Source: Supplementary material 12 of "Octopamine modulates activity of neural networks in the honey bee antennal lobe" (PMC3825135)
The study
The authors image calcium in projection neurons of the right antennal lobe, the first olfactory centre, in living, restrained forager honey bees (pollen foragers), and test what bath-applied octopamine does to odor responses and background activity.

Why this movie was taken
By file order and length it is probably one of the odor-response movies, recorded before treatment, in 1 mM octopamine, in 10 mM octopamine, or after wash. Nothing printed in the frames gives the odor (1-hexanol, 2-heptanone or 1-nonanol) or the condition; file order would fit 1-nonanol in wash, but this is unsure. Projection neurons were backfilled with the calcium dye Fura2-dextran (340/380 nm ratio). Single panel: the coloured patches are probably identified glomeruli on black, in false colour, with dark blue low and red high in the paper's colour scale. Odor responses were recorded at 5 Hz, with 30 frames before a 2 s odor pulse; it is not stated that the movie keeps every frame. No clock or scale bar.

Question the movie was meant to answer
Does the calcium signal in each glomerulus change around odor stimulation, in which direction, when, and is it the same across glomeruli?

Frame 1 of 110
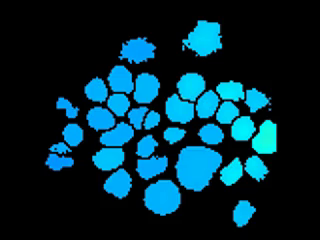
The projection neurons of the antennal lobe are probably near rest here, before any odor pulse. They are the output cells of the bee's first olfactory centre. Each patch, about thirty in all, is probably one glomerulus, a knot of neuropil where the axons of receptor neurons from the antenna synapse onto projection neuron dendrites and local, largely inhibitory, interneurons. In bees, most uniglomerular projection neurons gather input from one glomerulus and carry it to the mushroom bodies and lateral horn, so an odor is encoded by which glomeruli are driven and which are suppressed. Fura2 backfilled into these neurons reports their own calcium, which rises with depolarization and spiking and can fall when inhibition cuts ongoing firing. Octopamine, a modulator linked to arousal and reward, could change this balance, but one recording of uncertain condition cannot show its effect.

Now every glomerulus sits in the lower part of the ratio scale, and none stands out as strongly active. The ratio is modestly higher in a cluster on one flank, highest in the glomerulus at its outer edge. That may reflect greater background firing, but because the gradient spans neighbours, uneven background light or dye signal could also produce it. Only change over time will separate these.

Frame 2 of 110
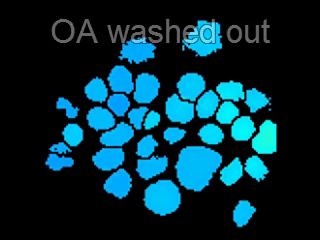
The antennal lobe has now had octopamine washed out, as the printed caption states, which settles the condition the first note left open. Any activity here therefore belongs to a network recovering from the drug, though recovery may be incomplete, since octopamine works through G-protein-coupled receptors whose downstream effects can outlast it.

Projection neurons still show no odor response. A few glomeruli read slightly higher, including one just inside the high-ratio flank and one near the opposite edge, while a few others, such as the one in the middle of the rosette on the low-ratio side, read slightly lower. A lamp change should push all glomeruli the same way, so these opposite shifts could be independent background firing, which bee projection neurons are known to show at rest. Measurement noise is just as likely from a single frame step. The flank gradient persists, which fits either a fixed optical offset or steady firing.

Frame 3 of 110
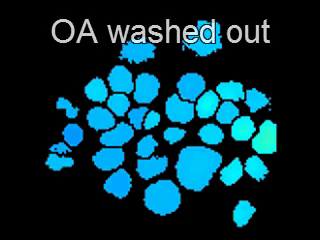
The projection neurons still look unstimulated, with no shared rise or fall that would mark an odor response. Glomeruli keep shifting separately: within the high-ratio flank, one dims while the neighbour on its inner side brightens. The centre of the rosette has rebounded from its low reading, and the glomerulus near the opposite edge has dropped after reading higher.

These quick reversals weaken the earlier suggestion of independent firing. If the movie keeps the 5 Hz sampling, successive readings are about 0.2 s apart. Calcium bound to dye usually takes longer than that to clear, so a rise from a burst of spikes should decay over several frames. Measurement noise is therefore the simpler reading, though brief background firing could be mixed in. The two outermost flank glomeruli remain highest and rise slightly, a change still within this flicker. An odor response would have to exceed this baseline scatter and last for several frames.

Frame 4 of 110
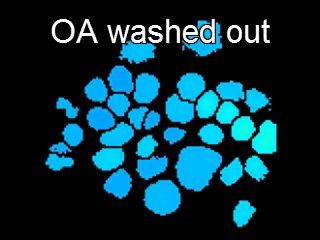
The antennal lobe is still in its pre-odor state, with single glomeruli moving up or down but no lobe-wide change in projection neuron calcium. In the high-ratio flank, the glomerulus that dimmed last frame has rebounded while its neighbour on the outer rim dims. The outermost glomerulus gives back its small rise, so that rise was flicker. On the other side of the lobe, two or three rosette glomeruli fall while one just beyond the rosette rises.

The two largest glomeruli hardly change. That fits measurement noise, which averages out over more pixels, although a large glomerulus could also average the firing of more projection neurites. Opposite moves in neighbours could look like lateral inhibition through local interneurons, but one reversal cannot show that. The flank gradient has outlasted this frame-to-frame flicker, so it is more than noise. Four frames span well under a second at 5 Hz, however, too short to tell a stable offset from calcium left by earlier firing.

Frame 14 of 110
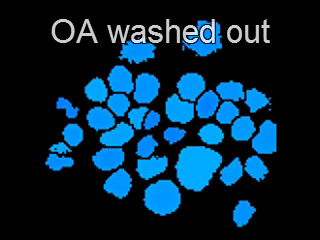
The antennal lobe has settled to a lower, more even ratio for now, and the high-ratio flank has lost its lead. Single glomeruli still flash up on the way, such as a small one on the inner side of the flank around frame 7. Most flank glomeruli then fall within a few frames, the outermost one last, between about frames 9 and 13.

Calcium in the flank's projection neurons may be relaxing as pumps clear it after earlier firing. However, every other glomerulus also drifts down, mostly by a few parts in a hundred of the display scale against about 7 to 15 in much of the flank, and the decline is graded across neighbours. A settling optical signal is therefore also possible. Routine bleaching is less likely, because three companion odor recordings of the same lobe show no such start; slight brain movement or changing background light in this recording would fit better.

Odor-evoked inhibition could also lower calcium, but if every frame was kept, this falls well inside the 30-frame pre-odor period. No glomerulus shows a sustained rise, so excitation is not yet evident. Any later response should be judged against this lower baseline.

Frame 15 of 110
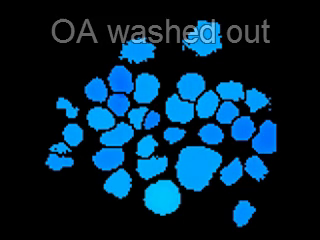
The projection neurons of one of the two largest glomeruli, the round one at the margin opposite the caption, may have just raised their calcium. It now has the highest ratio in the lobe, although earlier it hardly changed, and noise should average out well over its area. A burst of background firing in its projection neurons could do this, and calcium clearance should then keep the ratio up for several frames; an immediate drop would favour noise.

Meanwhile, three adjoining rosette glomeruli, including the centre, fall together, as do the outermost flank glomerulus and its two inner neighbours, while several small central glomeruli rise. Reduced drive or inhibition from local interneurons could cause such grouped falls, but slight brain movement or uneven light would also affect neighbours together. The opposite directions argue against a uniform lamp change.

If every frame was kept, the odor has not yet arrived, so this is spontaneous fluctuation or noise, not an odor response.

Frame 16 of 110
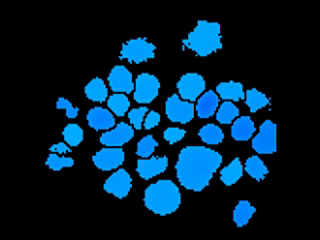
The projection neurons of the large round glomerulus at the margin probably did not fire a burst. Its ratio has already fallen back among its neighbours, and at the original sampling rate, calcium cleared from the cell should take longer than one step to do that. Last frame's tentative rise is therefore better read as noise, which evidently does not average out fully even over a large glomerulus; brief brain movement is one possible source.

The three rosette glomeruli that fell together have likewise rebounded, so they show no lasting inhibition by local interneurons. New dips appear in an oval glomerulus on the inner side of the flank, in another rosette member and in a small central one, and these need to persist before they count as suppression. The two outermost flank glomeruli stay low, consistent with their settled baseline. No lasting, odor-like response is evident.

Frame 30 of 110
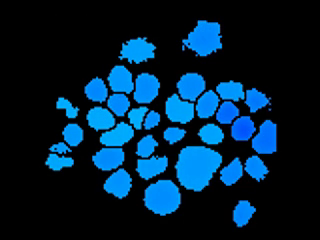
The projection neurons have reached about the end of the pre-odor period, if every frame was kept, without a lasting rise in calcium anywhere. The oval glomerulus on the inner side of the flank recovers from its dip, then dips and recovers more than once, and the rosette member and small central glomerulus also rebound, so those dips were not suppression.

The flank does more than flicker: its outermost glomerulus stays low nearly throughout, while its two inner neighbours rise briefly but end low, leaving these three, once among the highest, as the lowest in the lobe. Background firing in these projection neurons may be declining, but a slow optical drift or slight brain movement would also affect neighbours together. Several glomeruli elsewhere rise mildly midway and then subside, but their peaks are staggered over about frames 22 to 29. That staggering suits independent flicker or scattered background firing better than one movement of the whole lobe. An odor response must now stand out from both flicker and this regional drift.

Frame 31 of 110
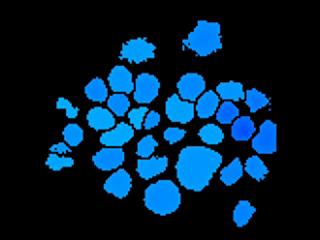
The projection neurons show no odor response yet. Every glomerulus keeps essentially the ratio it had one frame ago, and the two low inner flank glomeruli and their outermost neighbour stay the lowest in the lobe.

If every frame was kept, the odor valve would open about now, but silence here would not mean the odor is ineffective. Odor must travel to the antenna, receptor neurons must transduce it and drive the projection neurons, and calcium must then build up on the dye, so a response may lag by a frame or more.

Even the usual flicker is nearly absent in this step. Real network activity or camera noise would rarely pause in all glomeruli at once, so this is probably a repeated or nearly repeated frame. Counting frames may therefore misplace odor onset slightly, and the rise or fall itself will be the better guide.

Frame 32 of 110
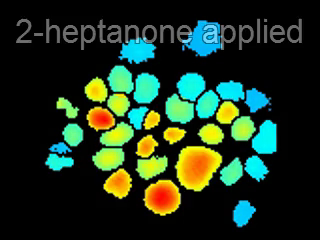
The projection neurons have begun a strong, patterned response to 2-heptanone, which bees release from their mandibular glands and which has long been called an alarm pheromone, though that role is disputed [PMC3472974]. The caption now names it, replacing the uncertain file-order guess of 1-nonanol. Within one frame step, calcium climbs highest in the large round marginal glomerulus and one outer rosette glomerulus, then in the largest glomerulus, several small central ones and another at the lobe margin. Receptor neurons tuned to this odor probably excite the projection neurons, opening their calcium channels.

Even the two inner flank glomeruli, the lowest a frame ago, rise strongly, so low baseline ratio did not mean unresponsive. Peripheral glomeruli rise only slightly, perhaps from weak drive or light scattered from active neighbours. One central glomerulus also rises only slightly beside a strongly active one, a sharp boundary that argues against movement or a lamp change. No glomerulus falls, so any inhibition by local interneurons may be limiting responses without pushing calcium below rest. The smooth peaks inside glomeruli may reflect image filtering.

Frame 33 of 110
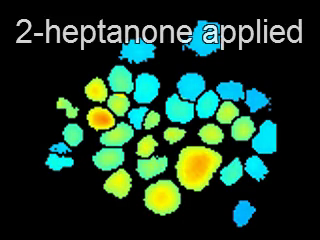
The projection neurons remain excited, but their calcium already falls from the first peak while the odor is probably still on, since a 2 s pulse would span about ten frames at 5 Hz. The response pattern survives: the largest glomerulus and the outer rosette glomerulus now lead, while the round marginal one drops most sharply, keeping about two thirds of its rise.

Several small central glomeruli also fall clearly, whereas the largest keeps about 85% of its rise and some rosette glomeruli lose almost nothing. This unevenness does not fit a simple lamp change. Receptor adaptation, or inhibition by local interneurons arriving just after excitation, could make the response phasic, strong at onset and then weaker. In other bee recordings, inhibitory responses begin slightly later than excitatory ones, and about 15% of responses are brief phasic excitations [PMC11377060].

The fall of the round marginal glomerulus is many times its pre-odor flicker, so noise does not explain it. If every frame was kept, losing a third of the rise in 0.2 s implies a time constant of about half a second, which calcium clearance could plausibly achieve. The next frames must show whether calcium decays further or plateaus.

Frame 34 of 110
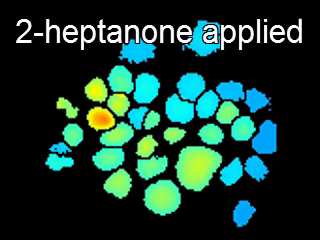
The projection neurons now split into two time courses: the outer rosette glomerulus keeps its calcium level from the last frame and leads the lobe alone, while the largest glomerulus drops sharply and the round marginal one falls further, to about 40% of its rise. The largest therefore held only for one step. Most rosette members, the small glomeruli between them and the lobe edge, and one small central glomerulus roughly hold their level, so firing there may still be replacing the calcium that is cleared. Elsewhere, receptor adaptation or inhibition by local interneurons probably reduces the drive.

The two time courses are regional: the rosette side keeps most of its rise, while the flank and margin decay. The flank glomeruli, including the weakly responding outermost one, are down to roughly a third to a half or slightly more of their rise, much like the strongly responding round marginal one. Because weak and strong responders lose a similar share, real decay can account for the flank's fall without invoking movement, although scattered light shared between neighbours could help align them. The steady outer rosette glomerulus, now through a third frame, is the best evidence so far for a sustained odor response.

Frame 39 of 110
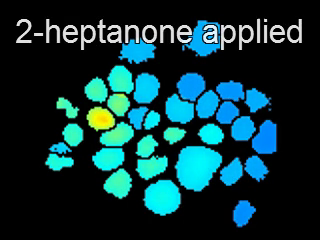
The projection neurons now separate into phasic and sustained responders, probably while the odor is still on if the pulse spans about ten frames; the caption only begins to dim at the end. The largest glomerulus and the round marginal one are down to about a quarter of their rise by frame 36, and the two inner flank glomeruli follow, then all level off apart from flicker. This slowing decline fits pumps clearing calcium after firing drops. Weakly responding flank glomeruli also return to about their pre-odor level but not clearly below it, as simple decay would predict.

The leading outer rosette glomerulus alternates between higher and lower readings but always stays highest, still at about 70% of its rise. The alternation is probably noise; continued firing likely sustains its level. The round glomerulus beside it at the lobe edge keeps nearly as large a share. Other rosette members, including the centre and the upper outer one, step down at the start of this stretch and then hold about 40 to 70% of their rise. Receptor adaptation alone should not spare particular glomeruli unless it differs among receptor types, so uneven inhibition by local interneurons could contribute, which calcium alone cannot settle. Where the decay levels off, there is no clear suppression below rest.

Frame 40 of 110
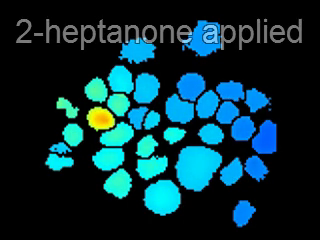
The projection neurons of the leading outer rosette glomerulus keep their calcium high as the odor pulse probably ends, suggested by the fading caption. Its small further rise is within its earlier alternation. Around it, the response narrows: the two adjoining rosette members on its inner side and another just above them fall, while its neighbours toward the lobe edge hold.

Because these neighbours fall as the leader edges up, their raised signal is unlikely to be mainly light scattered from it. Waning receptor drive or inhibition by local interneurons could sharpen the contrast, but one step cannot tell which.

The largest glomerulus and several small central ones also fall slightly, so their decay had not fully levelled off. The outermost flank glomerulus and its neighbours sink too, a graded, regional fall that could include optical drift, so it is not yet evidence of inhibition below rest.

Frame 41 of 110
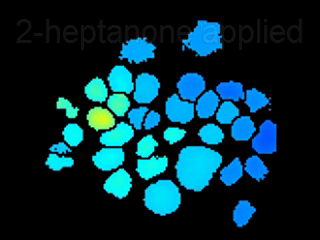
The projection neurons of the leading outer rosette glomerulus lose much of their calcium lead just as the caption all but vanishes, probably marking odor offset. If receptor drive is ending, fewer spikes would replace the calcium that pumps remove, so even this sustained responder should decay. However, it has alternated before and remains the highest in the lobe, so only continued falling will separate offset from noise.

Its neighbours toward the lobe edge, which held last frame, now fall too, most clearly the round one beside it, as does the lowest rosette member. The rosette member on its inner upper side roughly holds, so the decline is not uniform. The largest and round marginal glomeruli barely change, having lost most of their rise earlier.

On the flank, one or two inner glomeruli rise slightly while others dip. These opposite shifts are within the usual flicker, and give no sign of a shared offset response or of lasting inhibition below rest.

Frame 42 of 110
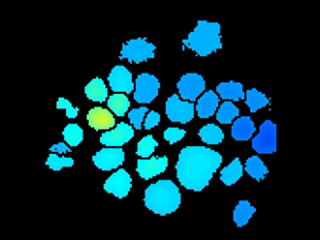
The projection neurons of the leading outer rosette glomerulus slip slightly further as the caption disappears, a second fall in a row. That fits calcium being pumped out once receptor drive ends, but the step is much smaller than the last one and within this glomerulus's earlier alternation, so it only mildly supports an offset decay. It still leads the lobe, so calcium is outlasting the caption, either because clearance is slow or because some firing continues.

Around it, the irregular glomerulus at the lobe edge keeps falling and the centre of the rosette edges down, while the lowest rosette member, the round glomerulus at the edge and the upper outer member hold. The largest glomerulus rises marginally, so its earlier decay has probably reached a plateau.

On the flank, two neighbouring glomeruli dip, while the small one beside the largest and one at the outer rim rise. Such mixed shifts look like the usual flicker and show neither a shared offset response nor sustained inhibition.

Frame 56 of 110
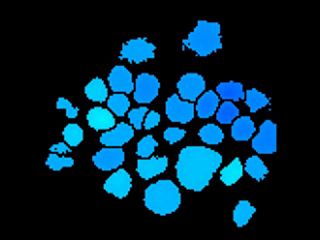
The projection neurons are returning toward rest as the odor response fades, and the leading outer rosette glomerulus now shows a clear offset decay. Its calcium drops mostly between frames 43 and 45 and keeps sliding until about frame 50, well beyond its earlier alternation, before it levels off. This supports the view that odor-driven firing sustained its plateau. The fall probably combines calcium clearance with waning receptor drive or lingering odor.

The other rosette members also decline, the uppermost after holding briefly, so the odor pattern has largely dissolved, although the leader keeps a small residual. The largest glomerulus holds a modest plateau, easing only slightly at the end.

The small glomerulus on the flank side of the largest one behaves differently. After decaying during the odor it climbs again and stays raised from about frame 48 to the end of this stretch, finishing as high as the leader. Eight or nine raised frames outlast single-frame flicker, so delayed or renewed firing in its projection neurons is plausible, though a local optical shift cannot be excluded. Isolated peaks in the round marginal glomerulus and in the outermost one's inner neighbour vanish within a few frames, so they are not sustained off-responses. Flank dips fluctuate, giving no firm sign of post-odor inhibition.

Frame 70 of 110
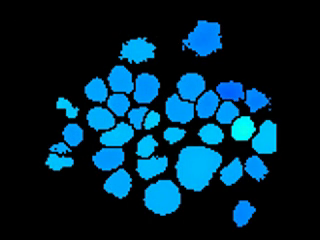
The antennal lobe has lost its odor pattern, and projection neurons now show brief, scattered calcium rises that are probably background firing. The former leader among the outer rosette glomeruli wavers, then sinks to its neighbours' level, ending its residual. The small glomerulus beside the largest one stays raised until about frame 62, then falls with some wavering.

The round marginal glomerulus jumps in a single frame at about frame 61, peaks above all others and subsides over the next two, while the largest glomerulus nearby barely changes. This fast rise and slower fall suits a burst of spikes, so spontaneous firing deserves more weight than before. A second jump at frame 69 vanishes in one step, which is harder to tell from noise.

The strongest event is on the flank: the outermost glomerulus and its inner neighbour rise together at frame 66, peak together at frame 67 and stay raised for about five frames, with the small glomerulus beside them on the inner side joining weakly. The inner neighbour climbs furthest. Shared network drive could couple them, though local brain movement or light shared by neighbours remains possible. If every frame was kept, this comes about five seconds after odor offset, late for a simple off-response.

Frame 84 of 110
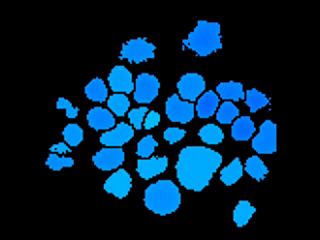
The projection neurons have returned to background, with brief rises in single glomeruli but no odor pattern. The bright inner neighbour of the outermost flank glomerulus loses its lead in a single frame step, peaks again at about frame 77, subsides over the next two or three frames and ends among the lowest. Its first fall is faster than its own decay during the odor, so calcium clearance alone can hardly explain it. Because the outermost glomerulus falls in the same step, a shared optical shift may have contributed. The second peak, with its more gradual fall, looks more like a burst of spontaneous firing in its own projection neurons.

The outermost glomerulus barely shares that second peak and ends low, which weakens the shared network drive proposed last time. Later, the isolated glomerulus at the lobe margin and the small one on the flank side of the largest peak together at frame 82, then subside; common input or slight movement could do this. The largest glomerulus changes only modestly. The flank's low final readings resemble its low state before odor, so they are not clear post-odor inhibition.

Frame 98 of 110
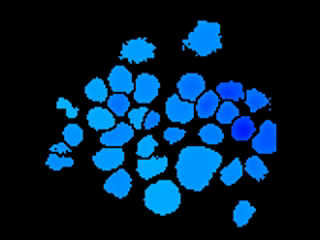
The projection neurons of the flank glomeruli drift to a lower calcium ratio, the lowest of the recording so far, while the rest of the lobe sinks only slightly. The glomerulus just inside the outermost one, which earlier peaked twice, has no further peak and becomes the lowest in the lobe. The outermost one sinks more gradually and only partly recovers, and the small one on the flank side of the largest also falls with fluctuations. The last note likened the flank's low state to its pre-odor one, but the decline has since continued.

Waning background firing or inhibition by local interneurons could cause it. However, the fall is regional, sits on a slight lobe-wide decline and, if every frame was kept, comes roughly 10 s after odor offset, so slow optical drift or tissue movement is at least as likely as post-odor inhibition.

The round marginal glomerulus stands out briefly: it jumps in one frame at frame 90, well above every other glomerulus, then falls back over the next two or so. A fast rise with a slower fall, in a large glomerulus with little flicker, is what a short spontaneous burst in its projection neurons should look like. No odor pattern returns.

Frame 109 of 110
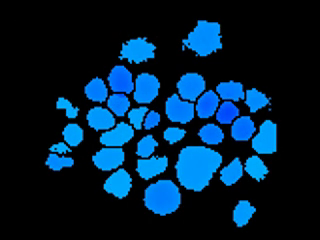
The projection neurons end the recording at background, without a renewed odor pattern, but adjoining glomeruli at the flank's outer edge show a brief shared calcium rise around frames 105 and 106. The outermost glomerulus and its inner neighbour climb by similar amounts, while the small one beside them, between the neighbour and the largest glomerulus, and another on the outer rim rise less. The inner ones lose most of the rise within about two frames, while the outermost falls more slowly and stays above its starting level.

This repeats the earlier joint rise, so shared drive regains some weight. Across the frames after the odor, the outermost pair fluctuates together more closely than any other adjoining pair, and it also tends to covary in companion recordings. That could mean common input through local interneurons, but neighbours generally covary more than distant glomeruli here, as light scatter, movement or uneven light would also produce. The flank's decline has reversed in this pair, while other flank glomeruli remain low, so it was not uniform, lasting post-odor inhibition.

Across the lobe, the uppermost rosette glomerulus drifts lower, and the round marginal one ends lower after wavering. Here 2-heptanone's clear effect was excitation, strong in some glomeruli and weak in others, phasic in some and sustained in a few. This one wash recording cannot show what octopamine did.

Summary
Projection neurons carry odor information from the antennal lobe's glomeruli to higher brain centres. Receptor neurons excite them and local interneurons, largely inhibitory, shape their firing; Fura2 reports the resulting calcium. Times below assume 5 Hz with every frame kept.

After octopamine washout, calcium ratios were low with flicker, and the flank's initial lead vanished by frame 14 (2.6 s), from declining activity or optical settling. At frame 32 (6.2 s), as the caption announced 2-heptanone, calcium rose within one step in every glomerulus, strongly in the largest, the round marginal one and an outer rosette glomerulus, but only slightly in several peripheral ones.

By frame 36 (7 s), the largest and round marginal glomeruli kept only about a quarter of their rise, probably through adaptation or inhibition plus calcium clearance. The outer rosette glomerulus stayed high until about frame 40, then decayed after the caption faded, mostly by frame 45 (8.8 s). By frame 70 (13.8 s) the odor pattern was gone. Brief rises in single glomeruli or neighbours, spontaneous firing or noise, continued to frame 109 (21.6 s).

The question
The movie answers this largely. Calcium rises across the lobe at odor onset, between frames 31 and 32, and the response differs in size and duration. Frame 33 shows the uneven pattern, frames 34 to 39 show phasic responders falling while the outer rosette glomerulus holds, and frame 42 shows it still leading. Frames 56 and 70 show the return toward background. The pattern is not a fixed reaction to an air pulse: in the companion 1-nonanol wash recording of the same lobe, the round marginal, the largest and a small flank glomerulus lead instead.

No glomerulus falls clearly below its pre-odor level during the odor. The same measure does find falls, in a few glomeruli, in a companion recording of 1-nonanol in 10 mM octopamine, so suppression of that size would have been seen. Later flank lows are unsettled, because drift and flicker are of similar size. Exact latency is uncertain too, since frame 31 is probably a repeat and the caption only approximates valve timing. One wash recording cannot reveal octopamine's effect.

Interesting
First, the largest glomerulus decayed early while the outer rosette one held, and it also outlasted the others with 2-heptanone in a companion recording in 10 mM octopamine. Uneven inhibition or different receptor adaptation could encode odor onset and duration separately. In other work, bee inhibitory connections between glomeruli are patchy [PMC10299490], and both sustained and phasic responses occur [PMC11377060]. I am fairly confident of the difference, less of its cause. Repeated trials with GABA receptor blockers, alongside receptor-neuron recordings, would help separate these.

Second, the small glomerulus on the flank side of the largest decayed during the odor, then rose again and stayed raised from about frame 48 to 62. This could be a delayed excitation after odor; confidence is low from one trial. Repeated trials and blank-air controls would test it.

Third, after odor the round marginal glomerulus jumped and subsided over two or three frames, clearly at frames 61 and 90, and the two outermost flank glomeruli rose together at frames 66 and 105. Spontaneous bursts are a fair reading of the first (moderate confidence). Shared drive for the second is less sure, because adjoining glomeruli generally covary and scattered light or movement could link them. Longer odor-free recordings at higher speed, with simultaneous electrophysiology and a calcium-insensitive reference, could separate firing from noise or movement.

